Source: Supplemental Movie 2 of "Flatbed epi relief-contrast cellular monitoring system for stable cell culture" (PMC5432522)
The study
The authors built a flat imaging system (eRC-CMS) that sits inside a CO2 incubator and images cultured cells with oblique LED light reflected from the culture plate lid. They test it on several cell types and culture formats.

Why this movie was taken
It is one of three movies, one per pancreatic cell line (MIN6, MIN6-m9, PANC-1), testing the system on thick, multicellular cultures. This one shows MIN6-m9, a subclone of the mouse pancreatic β-cell line MIN6 with high insulin secretion; a title card names it. Cells were seeded at 2.5 × 10^5 per chip on a PDMS chip of 100 round-bottom microwells, coated with Pluronic F-127 to prevent attachment. Imaging began immediately after seeding. The view is a single greyscale panel of several microwells, label-free, with no fluorescent markers. Microwells are 500 µm in diameter, 600 µm centre to centre; no scale bar is visible in the frames supplied. A clock in hours is printed at top right, reading 96 h in the last frame; the frame interval is not stated for this movie.

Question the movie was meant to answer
How does the arrangement of MIN6-m9 cells in the microwells change, if at all, over time after seeding?

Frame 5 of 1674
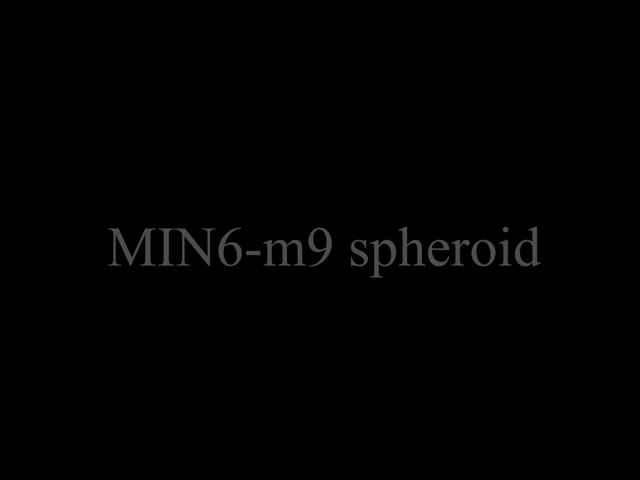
The system is a population of MIN6-m9 cells, mouse insulinoma-derived β cells selected for high insulin secretion, left to organise themselves in round-bottom microwells. Seeding 2.5 × 10^5 cells over 100 wells gives at most about 2,500 cells per well. Pluronic F-127 keeps proteins, and therefore integrins, from gaining a hold on the PDMS, so the cells' main available partners are one another. In other cell types, E-cadherin joins neighbouring cells through calcium-dependent contacts, its catenins link those contacts to actin, and actomyosin tension then tightens a loose aggregate into a spheroid. Islet-like clusters often secrete insulin in response to glucose better than flat cultures do. Electrical coupling of β cells through connexin-36 gap junctions is the usual explanation, but in clusters of the parental MIN6 line, lowering connexin-36 left the glucose response unchanged and a greater capacity to make ATP fitted better [PMC9367366].

The movie asks whether and how these cells rearrange over about 96 h: whether they stay as a loose sediment, cohere, compact, or later grow by division. Without labels, it can report the outline and texture of each cell mass, but not adhesion molecules or insulin release.

No cells are visible yet; this frame is only the title card. Its word "spheroid" names the expected product and is not evidence that one has formed. Freshly seeded cells are probably dispersed and settling, which the first image frames must confirm.

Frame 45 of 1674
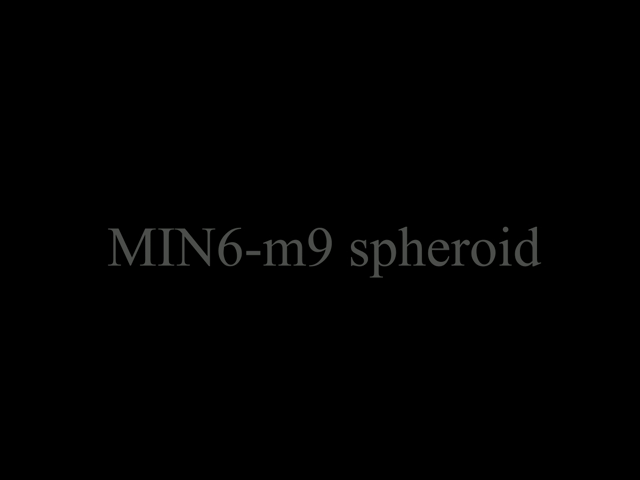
The MIN6-m9 cells are still out of view: the title card is only fading, so this interval carries no information about whether they have settled, touched or begun to cohere. No culture time can be assigned to it either, because the card carries no clock.

The first image frames will set the baseline, and what matters there is how far assembly has gone at the start. Cells that have only sedimented into a round-bottomed well should probably lie as a granular layer with single cells still resolvable and a ragged edge, since gravity alone can gather them. Active cohesion would be supported by a later inward retreat of that edge, away from the non-adhesive wall, with cell outlines blurring into one another. Gathering at the well bottom would therefore not by itself show that cadherin contacts had formed.

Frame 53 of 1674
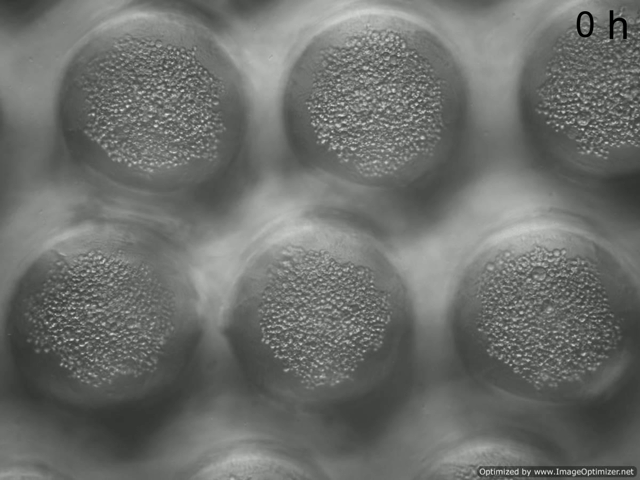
The MIN6-m9 cells start as a sediment, not a tissue. At 0 h each well holds a bed of separate, rounded cells with a ragged edge, and single outlines can be picked out almost everywhere. Rounding is expected of cells just dissociated, whose cortical tension is not yet balanced by adhesion to neighbours. Sinking is already largely over, which corrects my first guess that they would still be settling; suspended cells typically fall several micrometres per second, so minutes suffice.

Using the 600 µm well spacing as a ruler, the beds span roughly 350–400 µm of each 500 µm well. One layer that wide would hold fewer than 1,000 cells, so if the wells received near the 2,500 maximum, the cells are probably stacked. The similar beds from well to well fit gravity and the curved floor gathering them. Close packing gives cadherins neighbours to bind, but firm adhesion is not yet shown.

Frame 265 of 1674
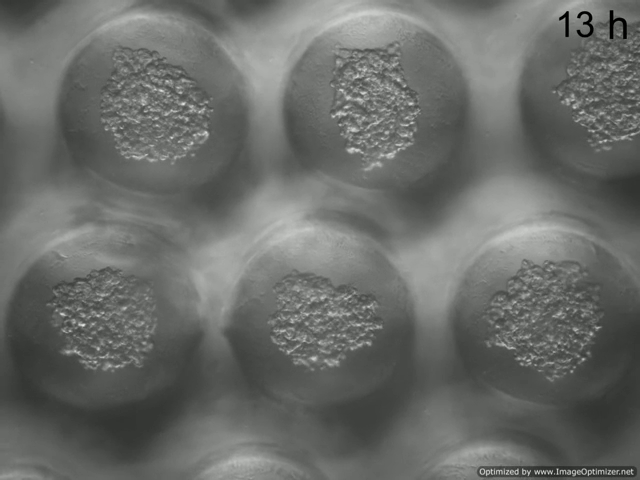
The MIN6-m9 cells have gone from a sediment to a cohesive, contracting mass. Their bed has retreated from the wall in every well, losing roughly 30–40% of its projected area by 13 h. The retreat is fastest in the first 4 h, when about a quarter of the area goes, and then continues more slowly in every well. Separate round outlines have merged into coarser clumps, with few cells stranded behind, meeting the test set earlier for cohesion. Gravity alone should not produce the straight or concave margins and lagging corners now present; these suggest uneven tension across linked cells.

Cadherin contacts and actomyosin probably drive this together. In mammary spheroids, shrinkage likewise begins with a fast aggregation phase that gives way to slower compaction; E-cadherin there stabilises existing contacts, in some lines only, and an intact actin network is indispensable [PMC6361217]. If few cells were lost, they must have packed closer, piled higher, or both; the view from above cannot separate these. The outlines remain angular and knobbly, and one mass still trails a loose tail, so these are irregular aggregates, not yet spheroids.

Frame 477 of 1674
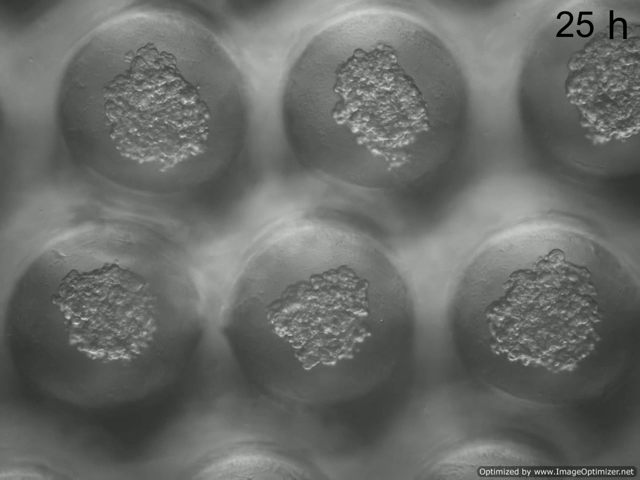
The MIN6-m9 aggregates have largely stopped contracting and are now remodelling their shape. Between 13 and 25 h their projected areas change little, with at most modest further shrinkage, compared with the large early loss. The cells now redistribute within linked masses: the mass with a concave margin between two corners rounds that side off by about 17–19 h, while another draws in its pointed end and pushes out a rounded lobe opposite. Such smoothing fits tissue surface tension, with cells exchanging neighbours to reduce exposed edge, but lobes and a loose tail persist, so rearrangement is slow and uneven.

One aggregate changes orientation markedly between 23 and 25 h, its straight margins seeming to turn together. It probably pivoted as a unit, which weak attachment to the Pluronic-coated wall would allow, although local reshaping could contribute. The plateau may mean that cell packing now resists actomyosin tension, or that division offsets compaction; individual divisions cannot be resolved here. None is yet a smooth spheroid.

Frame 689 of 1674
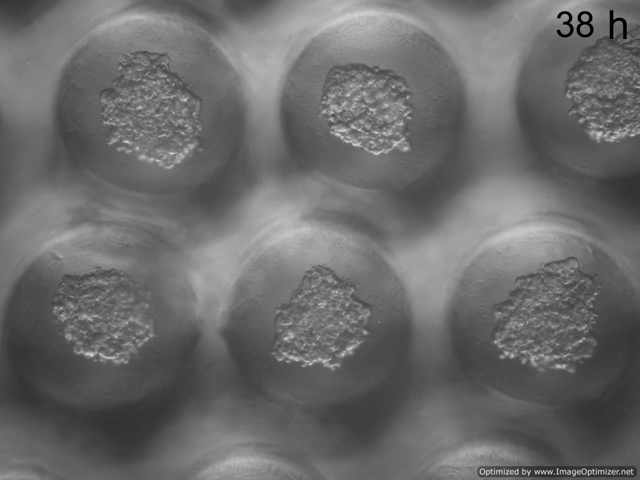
The MIN6-m9 aggregates now move as coherent bodies while their cells keep rearranging slowly. The elongated mass swings its long axis by about 40° at around 28–29 h, most of it in under an hour, and carries its loose tail with it, too fast and too coordinated for cell-by-cell migration. The mass below it shifts even faster: soon after 26 h its outline and visible surface change almost completely within about 10 min, so it probably tipped over as well as turned. These events strengthen the earlier pivoting explanation, with linked cells probably slipping together on the Pluronic-coated wall. Some neighbours stay still at each of these moments, so a knock to the whole chip is an unlikely trigger, though local fluid movement remains possible.

After its turn, the elongated mass draws its tail in, from a projecting arm at 29–31 h to a small knob at 38 h, and becomes rounder, with roughly 15% less projected area than at 25 h. Adhesion and actomyosin tension probably pull the edge cells inward, although tilting could foreshorten it too. The mass below loses a side shoulder over the following hours.

Progress differs between wells: one aggregate becomes more angular, another keeps its narrow lobe, and a third hardly changes. Bumpy surfaces suggest that outer cells have not flattened into a smooth, tightly joined layer. No aggregate clearly expands, so any division yields no visible net growth.

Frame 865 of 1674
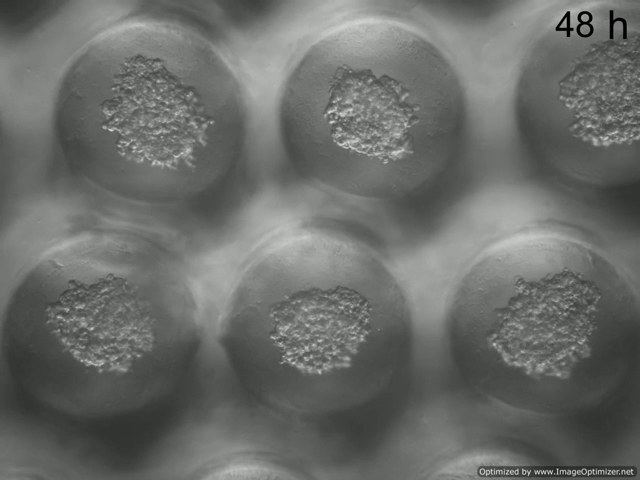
The MIN6-m9 aggregates are still reshaping as linked tissue, without clear net growth or further strong compaction. The clearest case is the lower middle mass, which begins with a peak; the peak leans to one side by 43 h, sinks by 45–46 h, and becomes a broad, blunt margin by 48 h. Because the peak shifts as it shortens, the mass probably turns a little while cells in the lobe exchange neighbours and are drawn into the body, as tissue surface tension would favour.

The mass that once carried the tail absorbs its last knob by about 41 h, then changes orientation between 46 and 48 h. Its neighbour to the lower right becomes narrow and upright at 46 h but broad and oblique again at 48 h, a reversal that fits pivoting or tilting better than rebuilding, and fits weak wall attachment.

Margins remain knobbly, and look rougher at 48 h in several wells. Loosely held or rounding edge cells could explain this, but division and death cannot be distinguished. Cohesion is thus well established, while smooth spheroid formation is not.

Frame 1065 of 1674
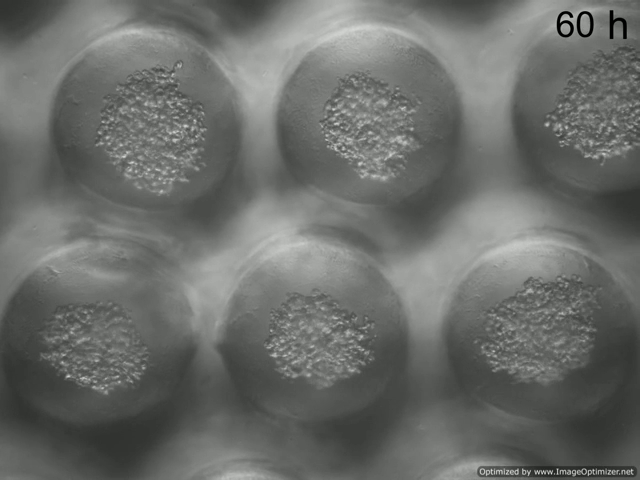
The MIN6-m9 aggregates seem to be shifting from compaction toward slight spreading, while still holding together as linked tissue. Between 48 and 60 h, the upper left, upper middle and lower right masses enlarge by roughly 10–15% in projected area; the lower middle one gains less and the lower left one hardly changes. Division probably contributes, but flattening, tilting or looser packing could too, and a top view cannot show volume.

The masses also grow more restless. In the upper middle and lower right wells especially, the visible surface is sometimes replaced almost entirely between images about 11 min apart, while marks on the well wall stay put. Cells could not exchange places that fast, so whole masses probably turn or tilt on the weakly adhesive wall. The changing outline must be read with that in mind: the upper middle mass shows a pointed lobe by 58 h that is blunter at 60 h, and the lower right mass trades a stepped side for a straighter one by 58 h, and either could be a new view as much as cell rearrangement.

Individual round cells stand out more across the surfaces, and a short chain of cells projects from the upper left mass by 60 h. This suggests that outer cells adhere weakly, perhaps rounding up to divide or dying. No smooth spheroid has formed.

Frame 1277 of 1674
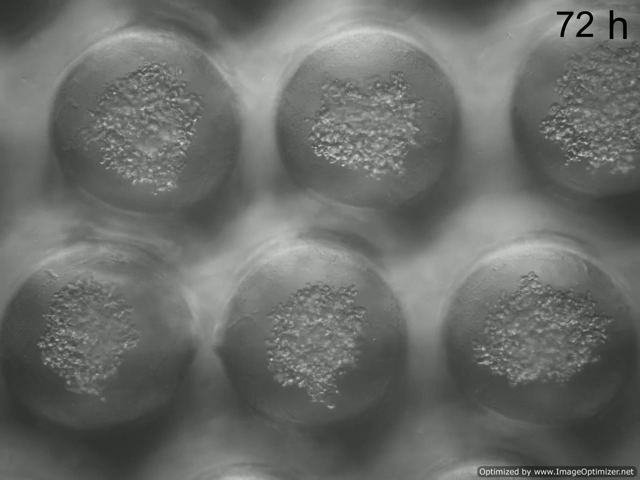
The MIN6-m9 aggregates hold together but turn and tilt far more often, and their edges become looser rather than smoother. Between images about 11 min apart, the visible surface is now replaced almost completely in roughly 15–35% of steps in every well, although the wall marks stay sharp and still. That is too fast for neighbour exchange alone, so the masses probably rock or roll as linked bodies, perhaps because their cells have little hold on the wall; what drives the motion cannot be seen.

Outlines change accordingly. The lower middle mass changes from broad to tall between 60 and 68 h. It trails a thin strand, roughly 50 µm long, at 66 h that is gone by 68 h, then carries a short tail of cells below by 72 h. The strand was probably drawn back, folded under or turned out of view, although detachment is possible. The lower left mass turns upright by 68–70 h.

Spreading is uneven: the upper middle and lower middle masses each gain about 15% in projected area, the upper middle one ending notched along its top, while the others gain less. Division could add cells, but flattening or loosening would look similar. Lobes keep appearing and vanishing, so surface tension is probably too weak to impose a round outline, and the ragged rims argue against steady progress toward a smooth spheroid.

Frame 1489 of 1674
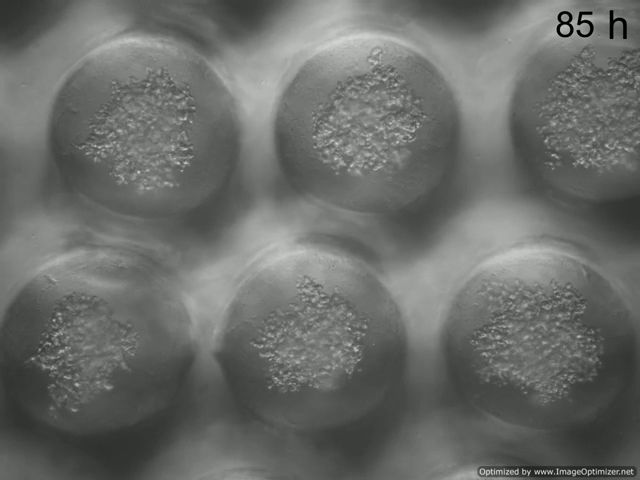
The MIN6-m9 aggregates stay cohesive but highly mobile: their cells remain linked, yet each mass keeps presenting a new outline as it turns. Much of the visible surface still changes between images about 11 min apart, most often in the upper middle well, so whole-body rocking or rolling probably accounts for many of the lobes that come and go.

In the lower middle mass, the tail below is largely gone by 77 h, when a waist indents its sides. A clump several cells wide projects from the opposite end from about 76 h, stands central at 80 h, appears as two horns at 82 h and as a single knob again by 85 h. Whether this is one lobe throughout cannot be followed through such turning, but no piece is seen to break away, which points to contacts strong enough to survive the motion. The upper middle mass loses its top notch, shows a pointed lower lobe at 77 h, then draws it in or turns it out of view and carries a small knob on top by 85 h. The lower left mass ends bent and deeply notched.

The lower right mass gains about 12% in projected area; the others change less, so division, if it continues, may be offset by shedding, death or stacking. Rims stay ragged, which supports weak surface tension, and no smooth spheroid has formed.

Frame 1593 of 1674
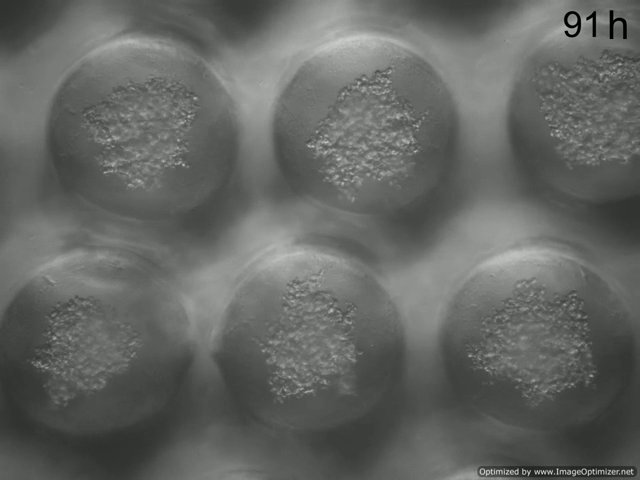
The MIN6-m9 aggregates continue to turn and remodel without settling, though a little less abruptly than before in most wells. In the upper middle mass, the small knob at 85 h gains a wider base by 86 h, leans to one side by 87–88 h, and forms the apex of a tapered peak at 91 h. Cells may move into the lobe's base under cadherin-based cohesion, but a turn of the mass could give the same change of profile. The same mass shows a side knob from 90 h and a pointed lower end by 91 h, so new irregularities still arise.

The lower left mass fills in its deep notch by 90–91 h, though a small clump still trails from its lower end; surface tension would favour the filling, while pivoting could hide a cleft. Meanwhile the lower middle mass becomes taller, and by 91 h its upper projection is drawn out into a thin forked strand, still attached. A few loosely held cells pulled into a line would look like this. Opposite trends in neighbouring wells argue against synchronous late compaction. Rims remain knobbly, no further spreading is evident, and no smooth spheroid has formed.

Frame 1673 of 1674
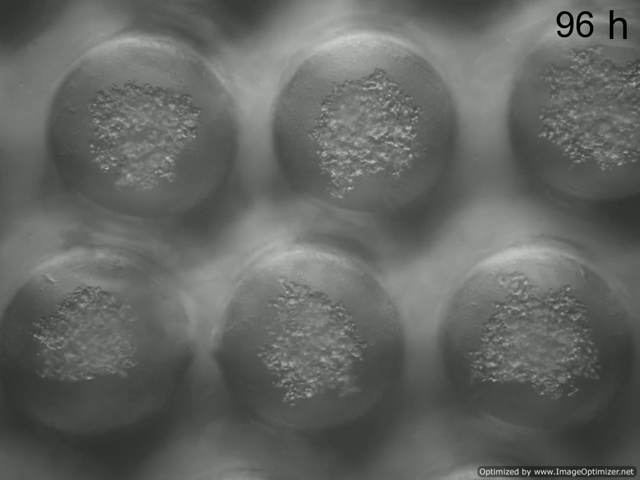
The MIN6-m9 aggregates end the culture cohesive, irregular and somewhat quieter, with few of the abrupt whole-surface changes seen in the preceding day. In the upper middle well, the tapered peak widens into a rounded shoulder by 93–95 h and the side knob disappears, while the lower lobe persists; cells probably move into the body under tissue surface tension. The lower left mass stays oblique with a trailing corner until about 95 h, then ends compact with a straight lower edge, through retraction, turning or both.

In the lower middle well, the forked strand at the upper end shortens by about 94 h, probably drawn back into the mass, whose top then forms a leaning peak by 96 h. The lower right mass keeps a small projection at its upper edge, which looks larger and sits further to one side at 96 h; that is too quick for growth by division, so tilting or shifting of already linked cells is likelier.

Over 96 h, then, sedimented cells cohere and contract until about 48 h, then become restless and looser-rimmed. The upper middle, lower middle and lower right masses end about 15–40% larger in projected area than at 48 h, while the other two show no clear net change. Knobbly rims remain, so these are irregular aggregates rather than smooth spheroids; insulin function is not tested here.

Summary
MIN6-m9 β cells, denied a hold on the Pluronic-coated wells, gather by gravity and then bind one another. At 0 h they lie as beds of separate round cells, about 365–390 µm across. By 13 h each bed has lost roughly 30–40% of its projected area, fastest in the first 4 h, and has become a cohesive clump. Cadherin adhesion and actomyosin tension are the probable drivers, known from other work [PMC6361217] but not visible here. From 13 to 48 h contraction slows to about a further 10% on average, while the aggregates absorb tails, round off corners and sometimes turn as units, most clearly at 26–29 h. After 48 h they become restless, turning or tilting many times a day until about 90 h, their rims loosen, and three of five spread. Lobes come and go until 96 h. The masses stay cohesive but irregular, and division, death, flattening and stacking cannot be separated without labels or depth.

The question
Yes, the arrangement changes: dispersed sediment becomes one cohesive aggregate per well, which then keeps remodelling and turning without becoming a smooth spheroid. The movie answers this clearly for outline and partly for three-dimensional arrangement. Frame 53 (0 h) against frame 265 (13 h) shows the early contraction. Frames 477–865 (25–48 h) show reshaping with little further compaction. Frames 1277 (72 h) and 1673 (96 h) show ragged, loosened rims and notches or lobes in several wells. The upper middle, lower middle and lower right aggregates are about 15–40% larger in projected area at 96 h than at 48 h; the other two show no clear net change. In the paper's companion movies, parental MIN6 cells round up into small smooth spheroids by about 25 h, while PANC-1 aggregates stay irregular, so failure to round here is not simply a property of the wells. Height, cell number, adhesion and insulin secretion remain unknown.

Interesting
First, rims become looser after 48 h, which partly reverses compaction. Edge cells may be dividing, dying or losing cadherin contacts. In parental MIN6 cells, impairing E-cadherin adhesion leaves loosely packed colonies [PMC5471211], and in another epithelial line rounding needs properly tension-sensitive α-catenin [PMC10511042]. I am fairly confident of the loosening, but not its cause. E-cadherin staining, a live death dye and a cell-cycle reporter would separate these.

Second, whole aggregates turn abruptly, rarely before 48 h in most wells and often between 60 and 85 h, when much of the visible surface can change within about 11 min although the wall stays still. After the first few hours, neighbouring wells do not jump together more often than chance, so knocks to the whole chip are an unlikely cause. Weak wall attachment probably permits the turning; the force could be cellular or local fluid movement. Parental MIN6 spheroids hold still throughout. I am fairly confident of the turning, not of its force. Sparse nuclear labelling with 3D tracking would distinguish rotation from rearrangement, and myosin inhibition, with an undisturbed control, would test cellular force.

Third, by 72–96 h several aggregates have a smoother-looking centre than rim. The core may be more tightly packed, or stressed by poor oxygen supply, but a domed centre lying out of focus could look the same, so confidence is low. Optical sections with membrane, hypoxia and death markers would test this.

